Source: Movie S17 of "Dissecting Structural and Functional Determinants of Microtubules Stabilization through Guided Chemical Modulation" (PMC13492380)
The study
The authors stabilize microtubules with paclitaxel, new C7-modified derivatives or the GTP analogue GMPCPP, which give different lattice structures, and test how motor proteins and Tau interact with each.

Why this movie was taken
It belongs to a cell-free assay. Unlabelled, GMPCPP-stabilized microtubules made from porcine brain tubulin are fixed to a coverslip. Purified Tau-mCherry (the 441-residue isoform) is added at 10 nM and filmed, then at 40 nM and filmed again in the same area; this should be the 40 nM step. Single panel, TIRF microscopy at room temperature; the orange signal is presumably Tau-mCherry. One frame every 7 s; printed clock 00:00:00 to 00:03:58. Scale bar 5 µm.

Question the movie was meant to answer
How is the Tau signal distributed along these microtubules, and does it change over time?

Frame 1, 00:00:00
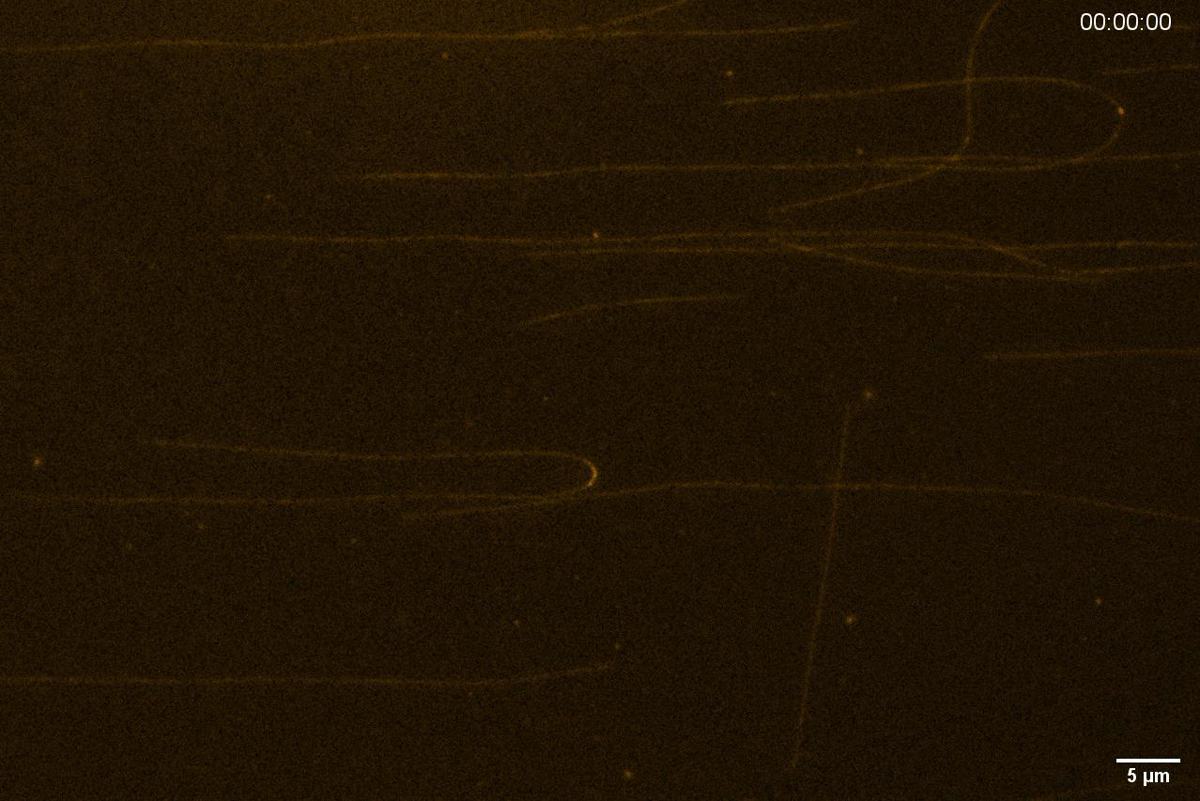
Tau is a largely disordered neuronal protein whose repeat region lies along microtubule protofilaments, bridging neighbouring tubulins. Single molecules bind, diffuse and detach quickly, with dwell times of about 0.7 s measured on dynamic microtubules [PMC9589210], but on GDP or paclitaxel lattices Tau can also join cooperatively into sharp-edged patches, called envelopes or condensates, that compact the tubulin spacing. GMPCPP holds the lattice in an extended, GTP-like state that resists this compaction, and in other studies Tau forms few or no envelopes there [PMC13619133]. With purified parts only, the assay probes what the lattice itself permits when Tau is raised from 10 to 40 nM.

At clock zero Tau already decorates the microtubules thinly, probably left from the 10 nM step, since a companion movie shows these same filaments already coated. Because the tubulin is unlabelled, the filaments are seen only through their bound Tau-mCherry, and most straight stretches carry a weak, nearly continuous signal without obvious patch boundaries. The clear exception is the tight hairpin, about 1.5 µm in radius, where Tau is almost five times denser than on straight filaments; the broader loop near the top carries only a spot at its bend. Bending strains the lattice, compressing the inner side and stretching the outer, so curvature may locally favour Tau. Lattice damage or a nearby aggregate could also contribute. Brighter crossings and bundles probably just sum Tau from several filaments, and off-filament dots are probably Tau stuck to glass.

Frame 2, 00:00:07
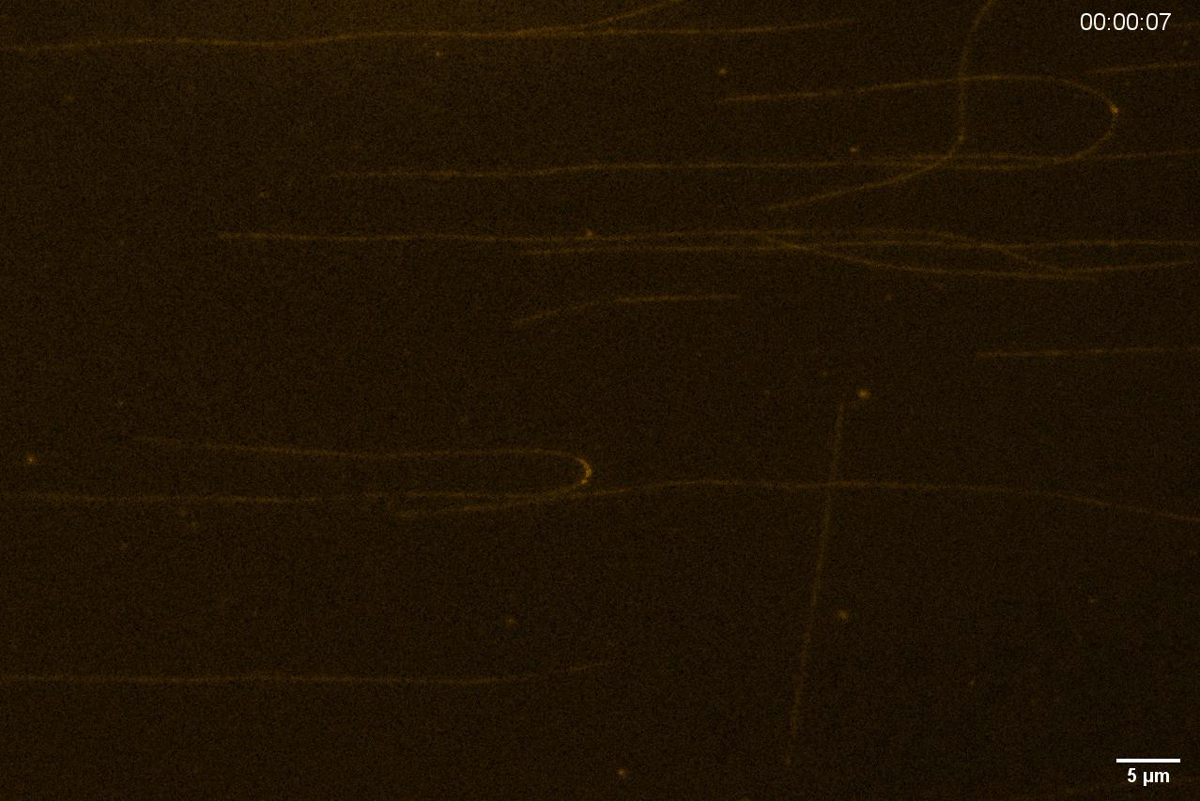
Tau's distribution holds steady over these 7 s: straight stretches keep their thin, nearly continuous coat, and no sharp-edged patch appears or spreads. Single Tau molecules usually stay bound for only seconds, so many have probably been replaced in this interval. A stable average then suggests that binding and release are near balance, although individual exchange is not resolved here and one interval cannot exclude slow loading.

The hairpin remains the densest site, with its signal still confined to the bend and slightly more beaded than before, a difference within noise. Its persistence argues against a chance cluster of briefly bound molecules and suits a lasting local property, such as strained or damaged lattice, or a stuck aggregate. The spot on the broader loop also persists. Filaments and the lasting off-filament dots shift together, which is stage drift rather than microtubule gliding, and supports those dots being Tau stuck to glass.

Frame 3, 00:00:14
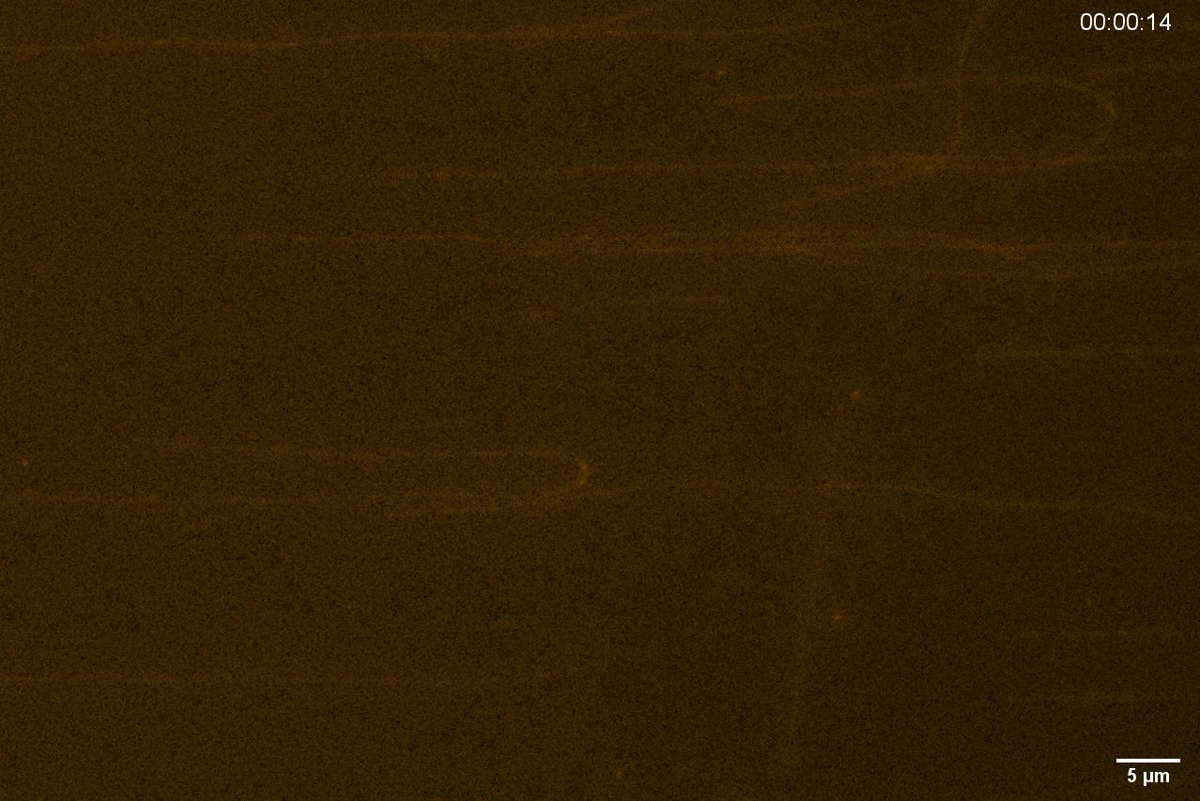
Tau has probably not left the microtubules, although its signal on them suddenly drops in contrast while the glow between filaments rises across the field. The off-filament dots thought to be Tau stuck to glass fade or vanish too. Release from the lattice would not explain that, or the brighter background, whereas a slip in focus or a change in the evanescent illumination could dim everything at the surface together.

The likely cause is fresh Tau-mCherry entering the chamber: more free Tau would raise the background, and the exchange could disturb focus. Companion movies that begin with an almost dark field show Tau first arriving by this same clock time, also blurred, so the addition seems to belong to the protocol. The first two frames then show Tau from the 10 nM step, and the 40 nM step starts about here, although the pipetting itself is not seen.

The filaments keep their paths, and the hairpin bend still carries the densest Tau, as expected for a lasting site. No patches are discernible, but binding cannot be judged reliably at this contrast.

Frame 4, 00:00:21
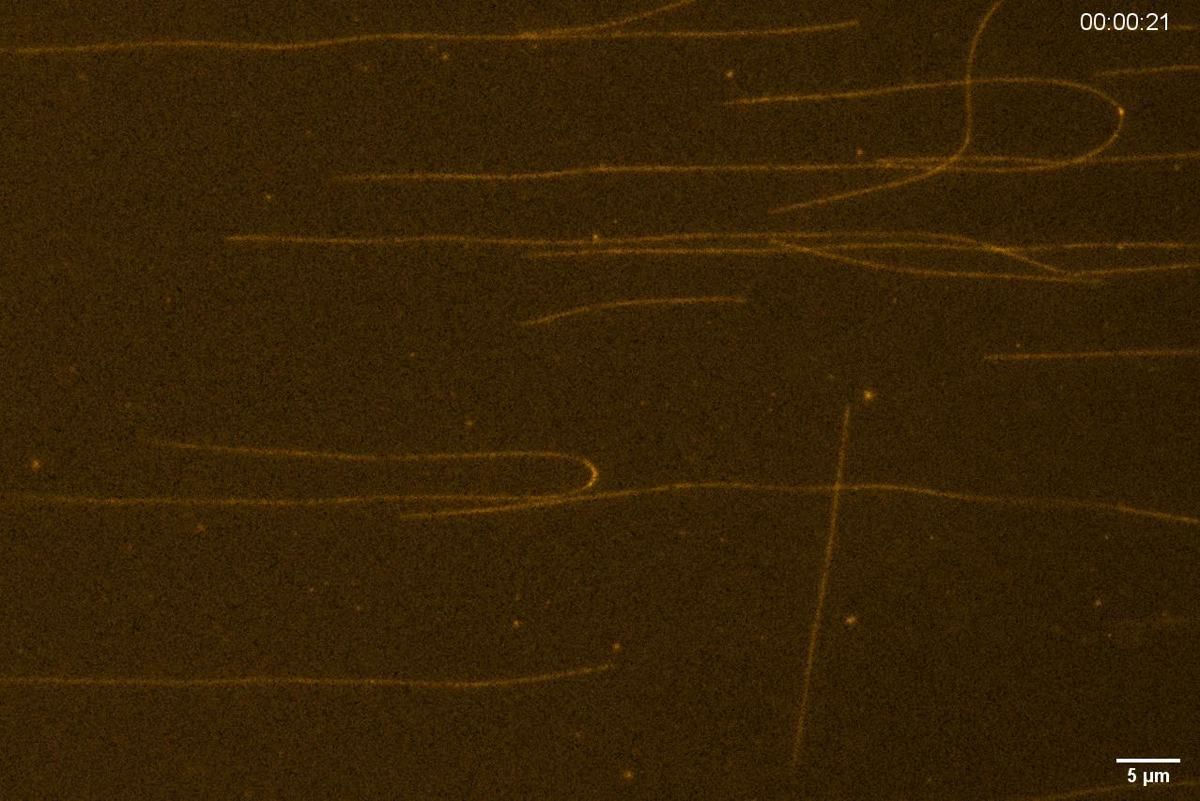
Tau now coats the GMPCPP microtubules along their whole visible lengths, in a fairly even layer that runs right up to the filament ends and carries about twice the signal of the first frames. The filaments are about as sharp as they were then, so refocusing explains the end of the 00:00:14 dip but not this gain: more Tau has bound, within 7 to 14 s of the probable addition. That speed suits fast binding to exposed sites.

The glow between filaments stays about 1.7 times its starting level, which fits more free Tau-mCherry in solution. Brighter illumination could contribute, since the glass-stuck dots brightened too, but it would have raised every site alike. The hairpin bend instead gained only about 30%, so its lead over straight filaments narrows from nearly fivefold to about threefold. Its favourable sites were probably already fuller at the lower Tau concentration.

No sharp-edged patches have formed, consistent with non-cooperative binding on an extended lattice. The broader loop keeps its spot, so both local sites outlasted the disturbance.

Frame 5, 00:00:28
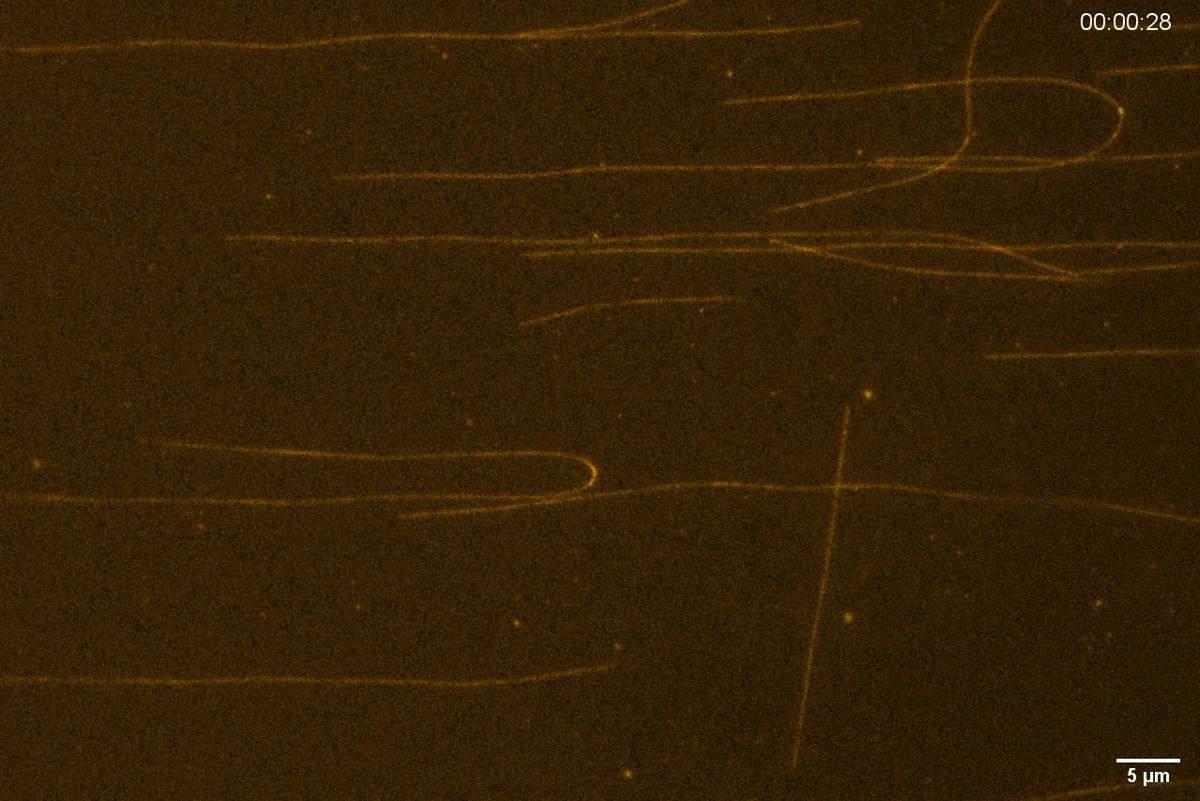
Tau's coat on the GMPCPP microtubules holds steady over these 7 s: the signal stays thin and nearly even to the filament ends, with no clear further brightening, no gaps and no sharp-edged patch. If Tau was added around 00:00:14, most of the loading was probably over by 00:00:21, as expected when molecules bind independently and exchange within seconds. Slow cooperative growth from nuclei would instead show as spreading boundaries, though such growth could still start later.

The hairpin bend keeps its denser Tau without spreading into the arms, so whatever favours binding there remains local.

Away from the filaments, several faint dots have appeared or vanished while most brighter ones persist. The faint ones are probably single Tau molecules or small clusters touching the glass briefly, alongside longer-stuck aggregates. They cannot be followed individually at 7 s per frame, so they reveal nothing about Tau's dwell time on the lattice.

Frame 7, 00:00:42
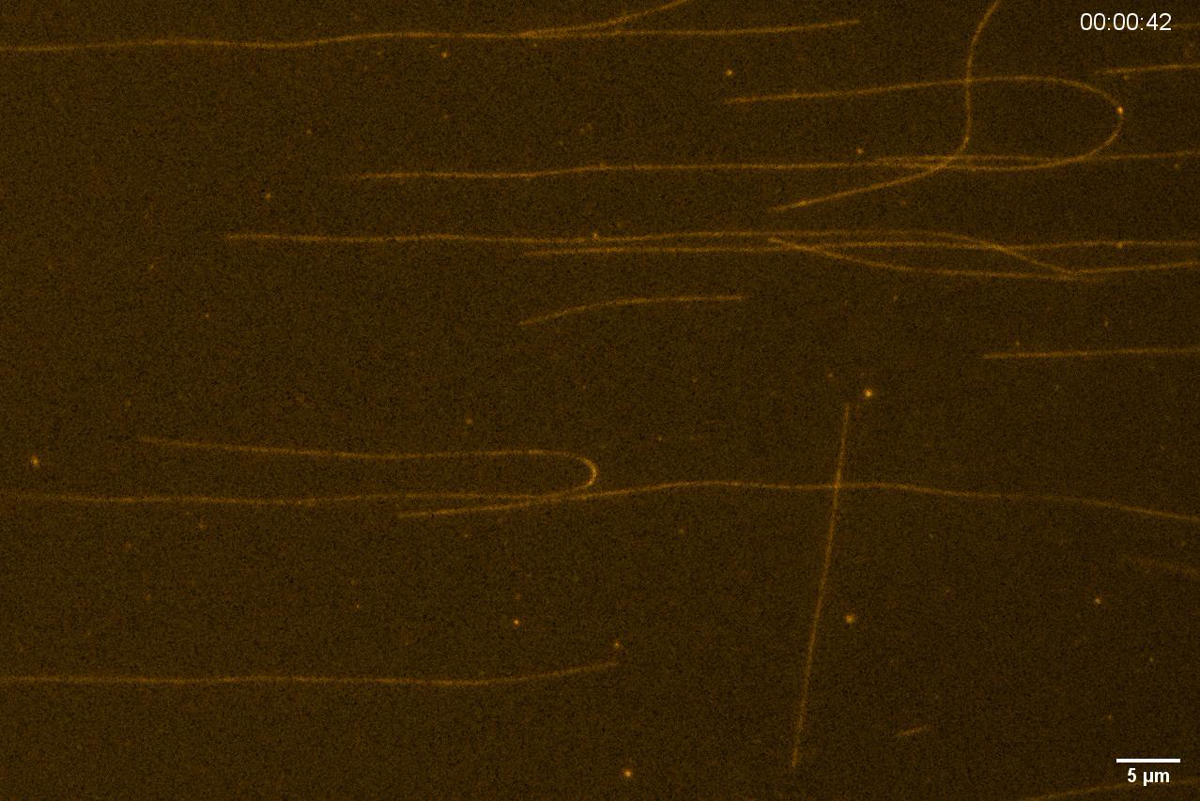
Tau stays spread along the anchored GMPCPP microtubules in a thin, nearly even coat, with no sustained brightening and no sharp-edged patch, so binding still looks close to balance. About 28 s after the suspected Tau addition, cooperative growth has still not become visible, although slower nucleation remains possible. The hairpin bend keeps its denser Tau, with no spread into the arms.

Two short, faint Tau-bearing segments are now visible on the right, one near the lower part of the field and a blurrier one farther up. They are probably drifting microtubule pieces, or parts of longer ones, that have come close to the glass. New assembly is unlikely because the assay needs no free tubulin.

Some anchored filaments also vary in brightness at their ends: one in the upper group fades over its last micrometre or so, while the hairpin's upper arm becomes clearer. Loosely held ends moving in the evanescent field would explain this better than shortening of GMPCPP-stabilized lattice, though local Tau changes cannot be excluded.

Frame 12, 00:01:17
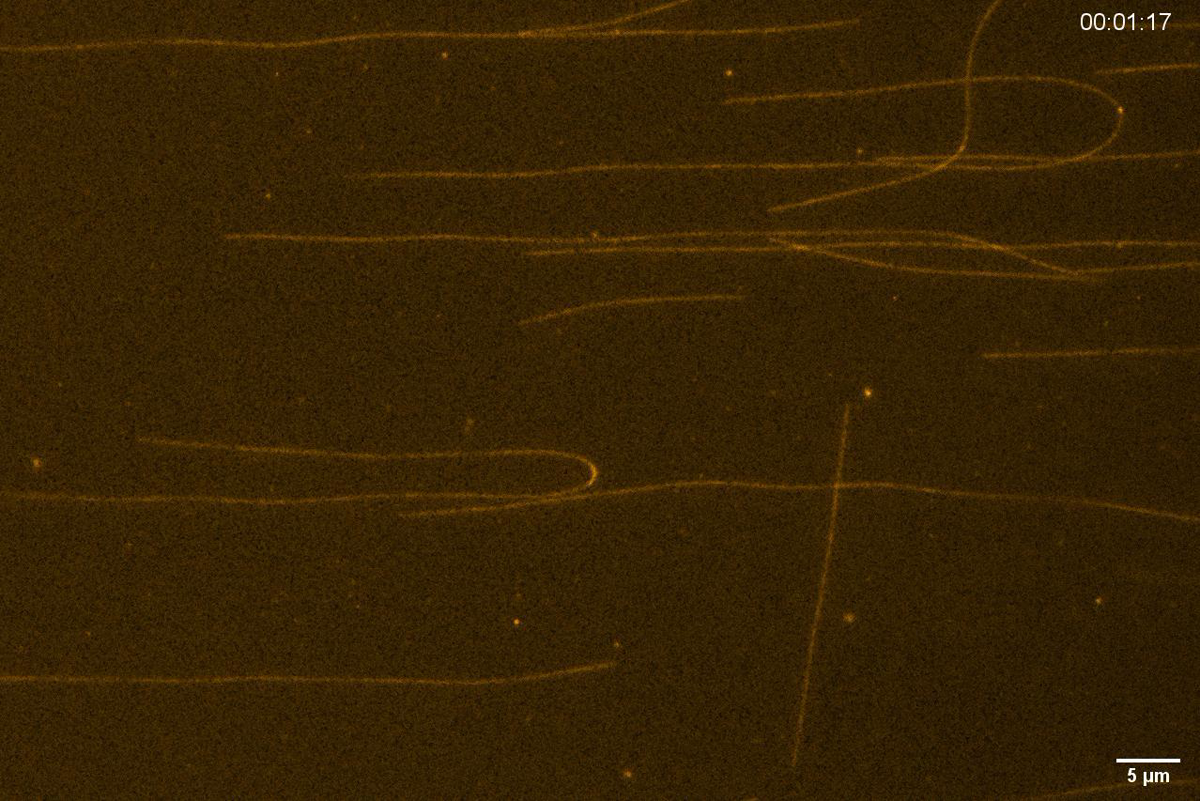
Tau keeps its thin, nearly even coat on the GMPCPP microtubules for another 35 s, with no lasting rise and no sharp-edged patch nucleating or spreading. About a minute after the suspected addition, this favours independent binding near balance over slow cooperative growth, as expected if the extended lattice resists the compaction that envelopes need. It doesn't show that the lattice stayed extended, because tubulin spacing is not measured here.

The hairpin bend still holds the densest Tau, without advancing into its arms. Bound Tau there may exchange while the favourable site itself stays put, but exchange is not resolved.

The short Tau-bearing segment low in the field turned to a steeper angle by 00:00:56 and was gone by 00:01:03, as expected for a loose microtubule piece leaving the evanescent field. The blurrier one above it also faded by 00:01:03, but a faint trace is back near the same place at 00:01:17. That one looks more like the end of a longer microtubule held beyond the field and swinging on and off the glass. Neither behaves like new assembly. Anchored filaments kept their lengths apart from flicker at loosely held ends.

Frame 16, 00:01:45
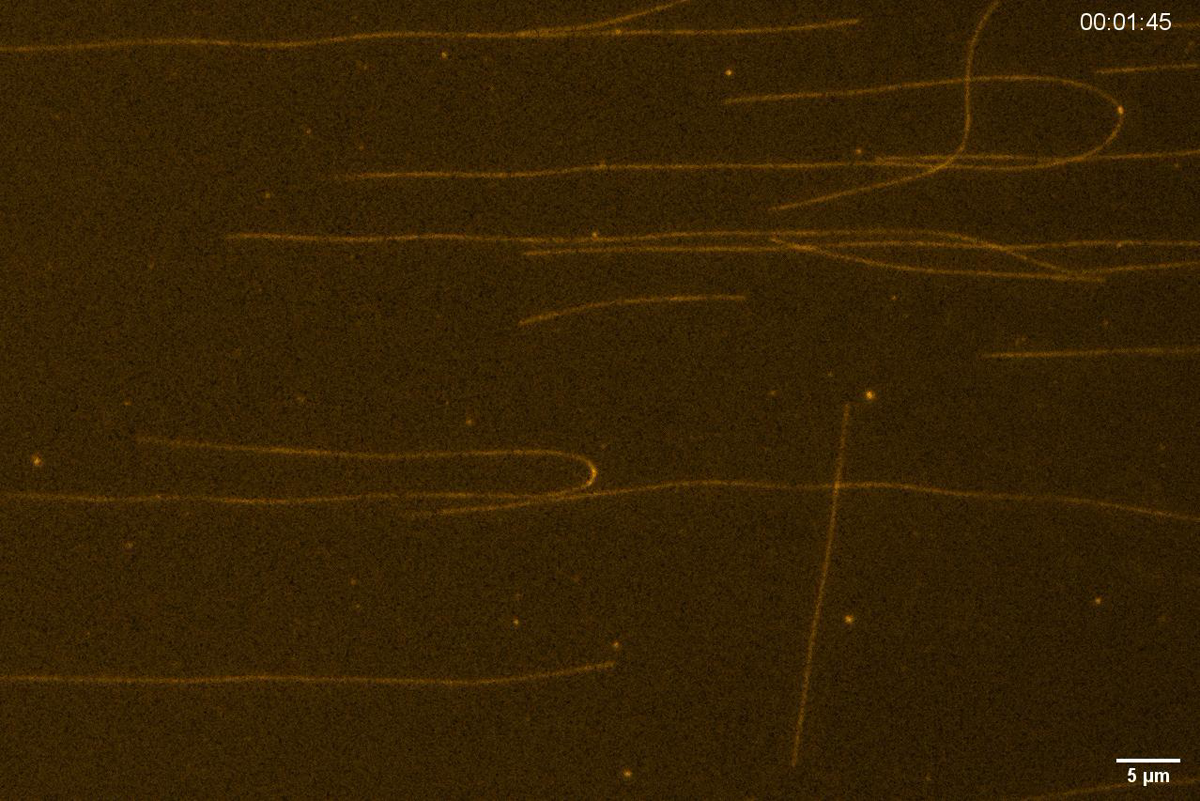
Tau keeps its thin, nearly even coat on the GMPCPP microtubules for another 28 s, with no steady gain or loss and no bright stretch spreading along a filament. About 90 s after the suspected addition, the distribution still looks like independent binding near balance. The coat shows no fading under repeated imaging, but neither do the glass-stuck dots. Bleaching is therefore probably slight here, and the steady coat cannot be taken as evidence that bleached Tau is being replaced.

The two curved sites differ in form. On the tight hairpin, Tau fills a short arc around the bend, whereas the broader loop carries a single compact dot. Strain-favoured binding should follow the curve, so it explains the hairpin better; the dot is more probably a small Tau cluster or a local lattice defect.

The last 2 µm or so of the hairpin's lower arm dims from 00:01:38. A loose tip lifting from the glass is more likely than shortening, since faint signal remains there. The Tau-bearing segment at the lower right, probably the swinging end seen before, is clear at 00:01:31 and 00:01:38 and has faded by 00:01:45.

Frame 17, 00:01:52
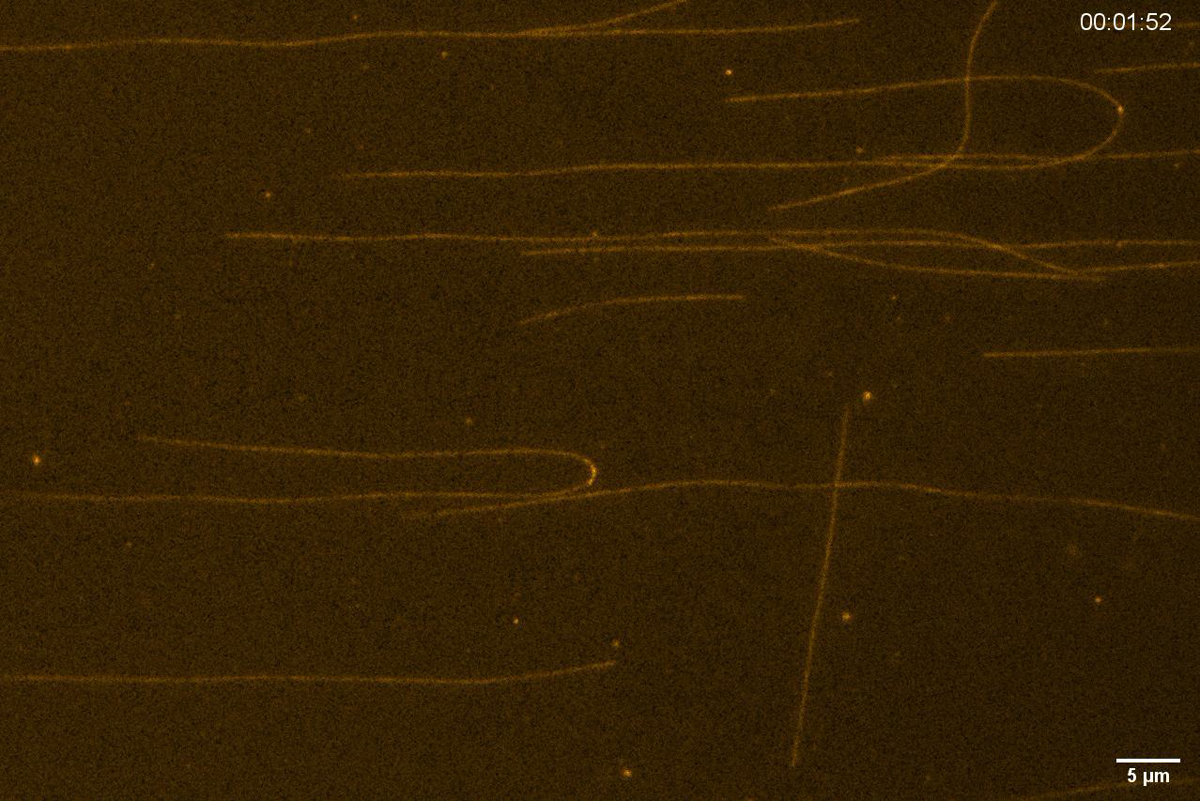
Tau's distribution did not visibly change over these 7 s: the coat on the GMPCPP microtubules remains thin and nearly even, and no sharp-edged patch nucleates or spreads. Close to 100 s after the suspected Tau addition, this again fits independent binding near balance, although a steady average cannot show how fast individual molecules exchange.

The hairpin bend keeps its dense arc of Tau unchanged. The broader loop's compact dot looks slightly weaker, but by no more than the frame-to-frame flicker, so neither site is clearly losing Tau.

Several faint dots between filaments come or go while the brighter ones stay, probably brief Tau contacts with the glass beside longer-stuck clusters. Because the surface itself gains and loses such dots, a faint dot lying on a filament need not be Tau bound to its lattice.

